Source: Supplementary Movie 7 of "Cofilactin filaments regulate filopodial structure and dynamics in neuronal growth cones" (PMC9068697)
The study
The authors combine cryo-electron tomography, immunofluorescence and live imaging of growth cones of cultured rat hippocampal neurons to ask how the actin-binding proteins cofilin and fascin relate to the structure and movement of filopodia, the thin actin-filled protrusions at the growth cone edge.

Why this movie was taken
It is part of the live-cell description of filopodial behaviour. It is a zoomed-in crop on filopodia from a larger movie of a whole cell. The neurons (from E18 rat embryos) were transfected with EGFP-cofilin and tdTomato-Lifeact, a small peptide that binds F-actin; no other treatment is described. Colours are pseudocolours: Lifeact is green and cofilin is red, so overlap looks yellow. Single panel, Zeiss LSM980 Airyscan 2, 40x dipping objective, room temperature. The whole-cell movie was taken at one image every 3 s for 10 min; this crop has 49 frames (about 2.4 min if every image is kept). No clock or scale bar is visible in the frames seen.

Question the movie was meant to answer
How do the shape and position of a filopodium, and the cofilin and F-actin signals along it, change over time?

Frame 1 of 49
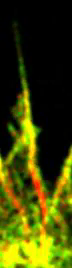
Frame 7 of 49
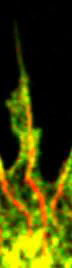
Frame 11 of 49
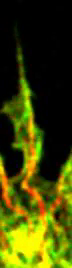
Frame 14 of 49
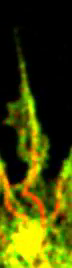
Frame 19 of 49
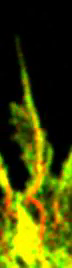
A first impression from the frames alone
Cofilin dominance may be set by a fixed zone at the growth cone margin that bundles pass through. Seen: at the start, cofilin dominance on the central shaft begins close to where the shaft enters the dim peripheral actin, and neighbours are cofilin-rich at similar depth. After the break, a shaft portion that had been mixed further out becomes cofilin-dominated on reaching about this depth. Late on, the distal edge of decoration stays roughly in place near the web margin while the bundle slides back. Established: cofilin prefers ADP-actin and binds cooperatively, so age-dependent decoration would normally be carried with the bundle. Inference: a local cue at the margin (dephosphorylated cofilin, competition with fascin or tropomyosin, or bending) could switch bundles as they cross it. Evidence is mixed: some mid-shaft cofilin moved with the bundle in frames 1 to 14, and the shaft stayed mixed inside the web around frames 22 to 28, perhaps partly from overlapping Lifeact.

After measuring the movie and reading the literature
Cofilin-rich fronts sometimes ride inward, sometimes stay
In filopodia of one rat neuron the cofilin-rich stretch lies on average near the growth cone edge, but its front rides inward in about half of the intervals checked and stays or moves outward in the rest, so a fixed switching line at the edge is not supported.

Is cofilin dominance on a filopodial bundle set by a place, the growth cone margin, or carried with the actin? The decisive tests (bleach marks, changed flow, phospho-cofilin, unclipped red) are not available here, and my measurements are mixed.

I traced the central shaft in all 49 frames and plotted the cofilin/Lifeact ratio. The reader was right that the red stretch begins about where the shaft enters the web, and that after the break, in frames 35-49, mixed shaft becomes red-dominant with an almost stationary front (0.44 px/frame, -0.08 to 0.91) while speckles slide inward. But over frames 1-30 the front moves inward at 1.56 px/frame (1.43 to 1.72), with the kink. This is not clean carriage: it is slow or stationary in frames 1-12, slower than speckle flow, and the veil also retreats.

In the parent movie the average ratio rises just inside the veil in 3 of 4 growth cone regions. Among 15 eye-chosen intervals on individual shafts, 7 fronts move inward, 6 show no clear motion and 2 move outward; in 5 of the 7 the slope agrees with local flow. Two cross the veil while the veil moves the other way. Aligning to the veil raises variance in 6 of 7 shafts, which speaks against a line tied to the margin, though veil tracking is noisy. Carriage predicts better than no movement at 8 frames in 5 of 7 shafts but in only 1 of 7 at 15 frames, and the average profile at fixed image position does better than carriage in 7 of 7 at 15 frames. The front in Movie 8 moves inward; in Movie 9 it has no net motion.

The signal limits this. Red is near clipping, and the switch is mostly Lifeact loss. Lifeact and cofilin compete for one site, so the loss fits cofilin binding without showing it.

What is seen, in one cell: fronts that move, stall and re-form around an average place. What is inferred: decoration starts at variable points, is partly carried by flow, and is added and lost. A soft positional bias remains open; spread from the broken end explains the post-break front equally well. In vitro work makes rare starts followed by growth plausible.

The paper reports the cofilin-rich base and its variable boundary, 2.6 microns behind to 2 beyond the veil (n = 79); Fig. 6d follows only the kink. In what I read, motion of the boundary against flow is not tested. The addition is modest; the re-formed base after 1 break deserves unclipped data.

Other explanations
(a) Local cue at the margin. Strict line about 7%; soft positional bias about 28%. For: median ratio of ridge pixels rises from -0.13 to -0.20 at the veil to +0.26 to +0.45 at 16-24 px inside in 3 of 4 regions; post-break front stationary in movie 7; no net motion in Movie 9; good prediction by the fixed-position mean. Against: the fourth region is positive from about 50 px outside and uneven after that; edge-veil correlation -0.20 to 0.57 in 7 shafts; aligning to the veil increases variance in 6 of 7 and predicts worse than no movement at 8 frames in 6 of 7 (1 tie). Veil tracking is noisy. The cue itself is untested.
(b) Spread from the new broken end, about 20% as the cause of the post-break switch only. For: the stretch grows from the proximal end at about flow speed (right panel). One event; not separable from (a).
(c) Probe and display effect: 50% as contributor, 12% as the whole story. For: red clipped, switch mostly Lifeact loss, Lifeact competes with cofilin, Lifeact-rich lamella overlaps the shaft. Against: the paper reports antibody-stained cofilin-rich bases in 46% of 1049 filopodial bundles.
(d) Bending sets cofilin: about 8%. For: kink and edge travel together. Against: the new stretch after frame 35 is nearly straight. One filopodium.
These are not all exclusive, so the numbers do not sum to one.

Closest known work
Nearest: PMC9068697 (source, opened): same cofilin-rich base, boundary variable relative to the veil; differs in being static, not compared with flow. Left as new: a time-resolved description in one cell of fronts that move, stall and re-form.
PMC10949937 (passages opened): fascin bundling slows start of cofilin clusters up to 100-fold; clusters remove fascin locally; cofilin prefers ADP-actin. In vitro, not growth cones.
PMC7717565 (passages opened): Lifeact and cofilin compete for the same site; explains green loss.
PMC3281045 (cofilin passages opened): turnover and flow in growth cones; no cofilin imaging along filopodia in those passages.
PMC9016625 and PMC5404920: abstracts only, from search; not used as tests.

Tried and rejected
Template matching of the crop into Movie 6 failed; the filopodium was matched by eye (side lamella, kink, label d), movie 7 frame 1 at about Movie 6 frame 24. The automatic web edge in movie 7 follows the lamella on the shaft in frames 4-30, so it is not a veil marker there. Line 'top' missed its filopodium and was dropped, leaving 7 shafts (5 in one growth cone). The 15 intervals were chosen by eye, so their proportions are not frequencies; in leftlow 25-62 and 88-105 the edge finder jumped between patches; in rightup 20-48 the edge-veil gap (42 to 62 px outside) disagrees with the fitted slopes, probably from such a jump. Movies 8 and 9 have weak flow correlations (r 0.08-0.34). Web (non-ridge) pixels were not measured as a control for the depth profile. No scale recovered: distances are display pixels, and movie 7 and Movie 6 pixels differ. An earlier draft counted 4 of 7 shafts at 8 frames; recounting a check gives 5 of 7.

